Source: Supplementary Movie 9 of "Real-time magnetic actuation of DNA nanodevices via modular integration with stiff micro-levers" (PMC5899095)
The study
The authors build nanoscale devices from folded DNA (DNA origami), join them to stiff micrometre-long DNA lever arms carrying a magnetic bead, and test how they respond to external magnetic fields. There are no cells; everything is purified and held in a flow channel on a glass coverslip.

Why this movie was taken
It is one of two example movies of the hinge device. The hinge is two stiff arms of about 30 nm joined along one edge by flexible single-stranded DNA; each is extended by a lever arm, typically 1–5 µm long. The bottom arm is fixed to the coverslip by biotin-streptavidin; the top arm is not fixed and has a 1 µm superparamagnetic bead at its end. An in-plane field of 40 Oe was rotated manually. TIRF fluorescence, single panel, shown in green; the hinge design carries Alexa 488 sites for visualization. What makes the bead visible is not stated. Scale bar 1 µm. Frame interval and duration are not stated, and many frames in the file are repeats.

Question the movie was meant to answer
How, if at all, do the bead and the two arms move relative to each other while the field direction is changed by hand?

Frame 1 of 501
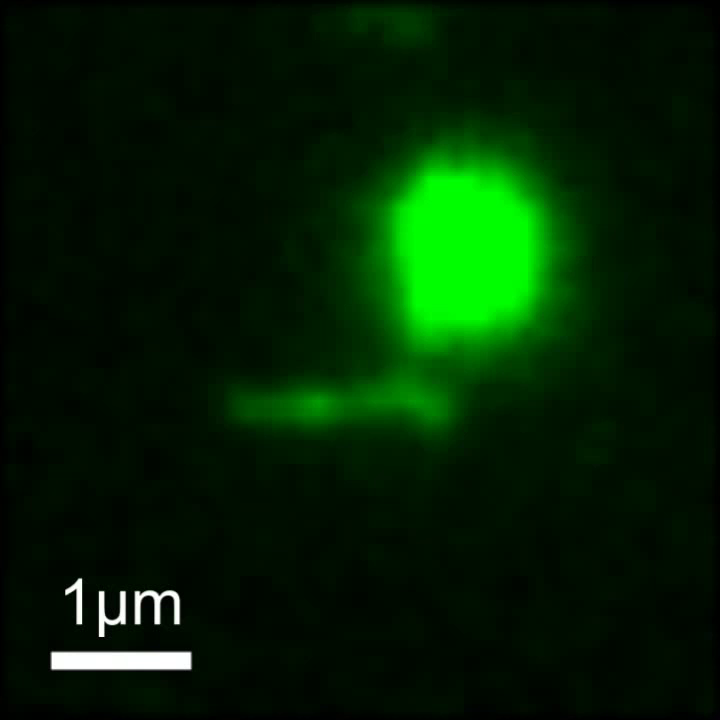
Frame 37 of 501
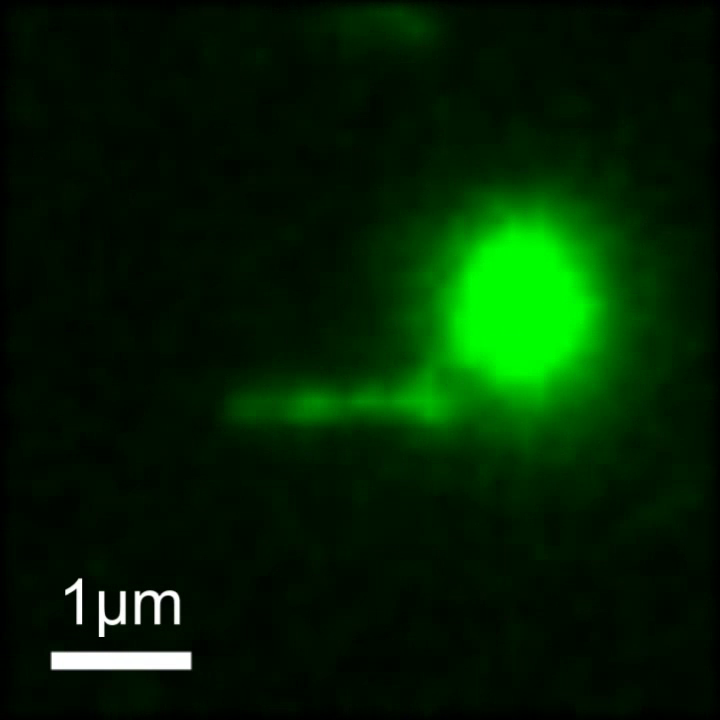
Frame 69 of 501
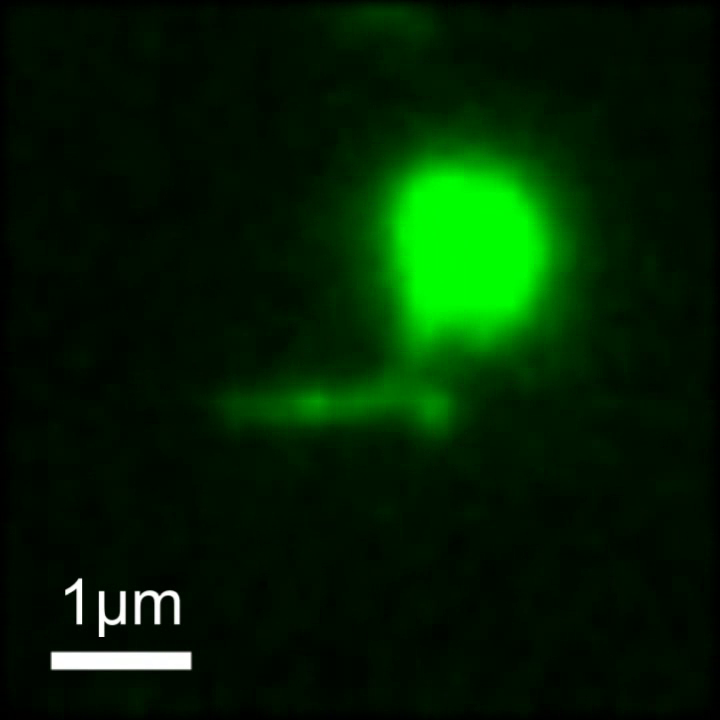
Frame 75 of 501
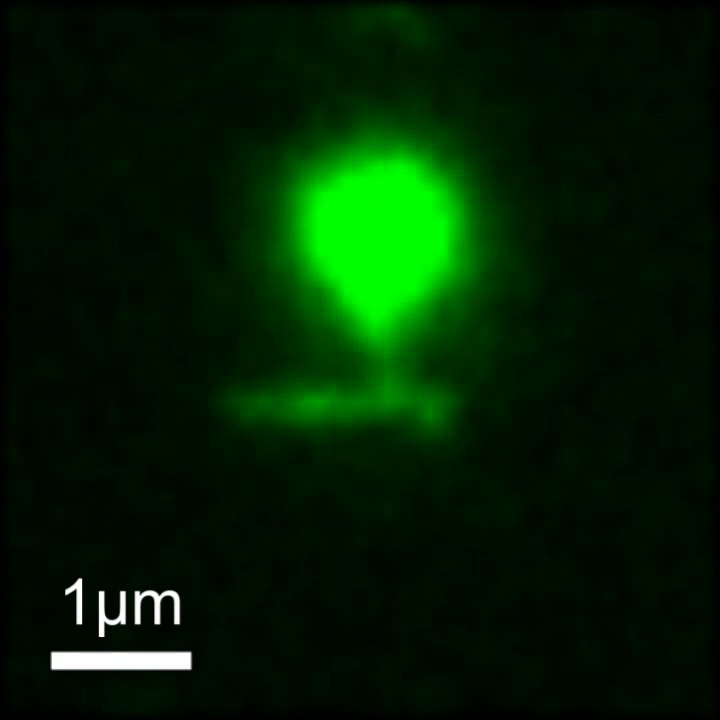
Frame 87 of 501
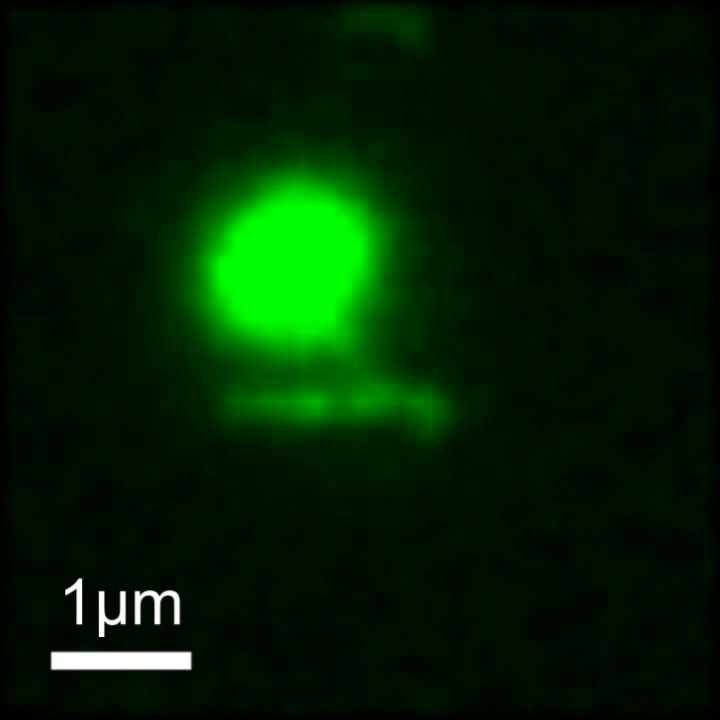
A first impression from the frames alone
A second corner on the bead appears to turn with it, a possible built-in marker of bead orientation. Seen: besides the taper facing the joint, the bead's outline often has another blunt corner. It points away to the bottom arm's side and slightly down when folded (99, 115, 367), sideways or slightly up around 55-75° (158, 159, 186, 343), up and toward the bottom arm past a right angle (229, 235, 458), and almost straight up or beyond near 150° (43, 501). By eye it keeps a roughly fixed offset from the neck, about 105-150°, over most of the swing and in both cycles. Inference: it may be a patch of extra labelled DNA or a stray lever fixed to the bead. If so, bead and lever turn as one body, and this evidence does not depend on the taper, which is indistinct near 140° and when folded. The notes mention only that the far side becomes pointed near the end. Limits: the bead is saturated, and some frames (443, 445) show two corners, so clipping or compression could mimic it.

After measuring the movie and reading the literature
A bump on the bead follows the lever
On one magnetic bead, a small bump in the glowing outline stays at about the same angle to the DNA lever in 136 of 167 images as the hinge opens and closes, which fits bead and lever turning together, but in another movie, probably of the same hinge, the bead's outline changes partway through and the bump leaves its place.

One lever of this DNA hinge is fixed to the glass; a magnetic bead swings the other. The reader saw a second corner on the bead's outline, besides the taper to the joint, that seemed to turn with the lever. The corner is real on this one bead, with limits.

The bead's core is clipped but its rim is not, so I traced the rim at four brightness levels in the 167 distinct images. The corner lies about 135-140 degrees from the neck, on the bottom-arm side, in 136 of 167 images: 65 of 83 and 71 of 84 in the two cycles. Shuffled outlines never matched its tendency to follow the lever. Predicting one cycle from the other needs a shape fixed to the bead as well as one fixed to the camera.

Against this, the raw corner direction follows the lever with slope 0.70, not 1, and only 24 of 39 folded images show the corner in place. A vertical elongation fixed to the camera probably causes part of the shortfall, but exact rigidity is not shown. The corner is also only about 45-50 nm high, below optical resolution.

The best reading is that bead and lever turn together in the image plane. This is expected: a uniform field twists a bead rather than pulling it, and the paper states near-rigid coupling. What makes the corner was not tested. Extra labelled DNA is plausible; a single straight lever poking out is not favoured, because the neck does not point at the corner.

Movie 10 probably shows the same hinge, so it is not an independent repeat. The corner is there in 121 of 160 images before frame 194. As the closed hinge is released, the neck shifts to the bead's other edge and only 4 of 42 later images have the corner in its old place. The whole outline then resembles its mirror image in 33 of 38 images, but the far side alone does so in only 23 of 38. A roll about the lever is therefore possible, not established; re-attachment or tilt would also fit. Movie 8, a different device, has no fixed corner.

The paper tracks bead centres. I found neither the corner nor the change in its text, in Figs 2, 4 and 5, in Supplementary Figs 10 and 12, or in the supplement passages searched. The nearest other work covers bead anisotropy axes and magnetic dimers that switch orientation by rolling and turning.

This is a modest result: one bead, an expected motion, and one unexplained change.

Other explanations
1. Clipping, compression or pixel-grid artefact, about 8%: for, clipped core, small height; against, cross-cycle prediction and shuffle null.
2. Camera-fixed elongation plus neck masking alone, about 8%: for, it is real and the raw slope is 0.70; against, R at slope 1 exceeds all 300 nulls that keep the mask, and camera-fixed shape alone predicts half as well as both.
3. Bottom-arm light, about 4%: affects the folded position; against, 110 of 126 images below 140 deg show the corner.
4. One straight lever overshooting the bead, about 15% as the corner's identity: for, a straight edge from neck to corner in frames 235 and 458; against, a pivot-to-corner line would slope about 15 deg (inference) but the neck ridge slopes about 4-6 deg.
5. Movie 10 change without a roll (re-attachment, out-of-plane tilt, shifted neck), together about 60%: for, far-side mirror preference only 23 of 38; no test here separates them.

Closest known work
PMC5899095 (source, opened): nearest; same device, near-rigid coupling stated, bead orientation never measured. Left as new: an outline mark on one bead showing orientation, and one change of outline in Movie 10.
PMC12895231 (opened, passages): superparamagnetic beads align an anisotropy axis with the field, and off-centre attachment couples bead rotation to tether height; no lever, no outline mark.
PMC13626079 (opened, passages): superparamagnetic dimers hop between two orientations by coupled roll-yaw rotation; a possible precedent for the Movie 10 change, but no lever.
PMC13579214, PMC9494703, PMC5339722 (search results only, not opened): magnetic DNA rotors, a review, magnetic tweezers on flagellar motors; no outline mark in the text returned.

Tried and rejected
Selected-peak slope near 1: set aside as circular after the unselected fit gave 0.70. Clean mirror flip in Movie 10: weakened, far side 23 of 38. Turning with the lever after the change: not testable, hinge range only 76-123 deg, R at slopes 1 and 0 is 0.91 and 0.92. Straight overshooting lever: not favoured. Movie 8: peaks scattered, R 0.41-0.55 at three levels, against 0.65-0.79 in Movie 9 at the same levels; hinge range -10 to 115 deg. Same hinge in Movies 9 and 10: background and arms register at 0.92 at best before the change, Movie 8 0.80, so likely, not proven; scale bars are 137 and 125 px but image scale fits best near 1.04. Movie 4 has a side bump by eye only; Movie 2 shows no outlined bead.

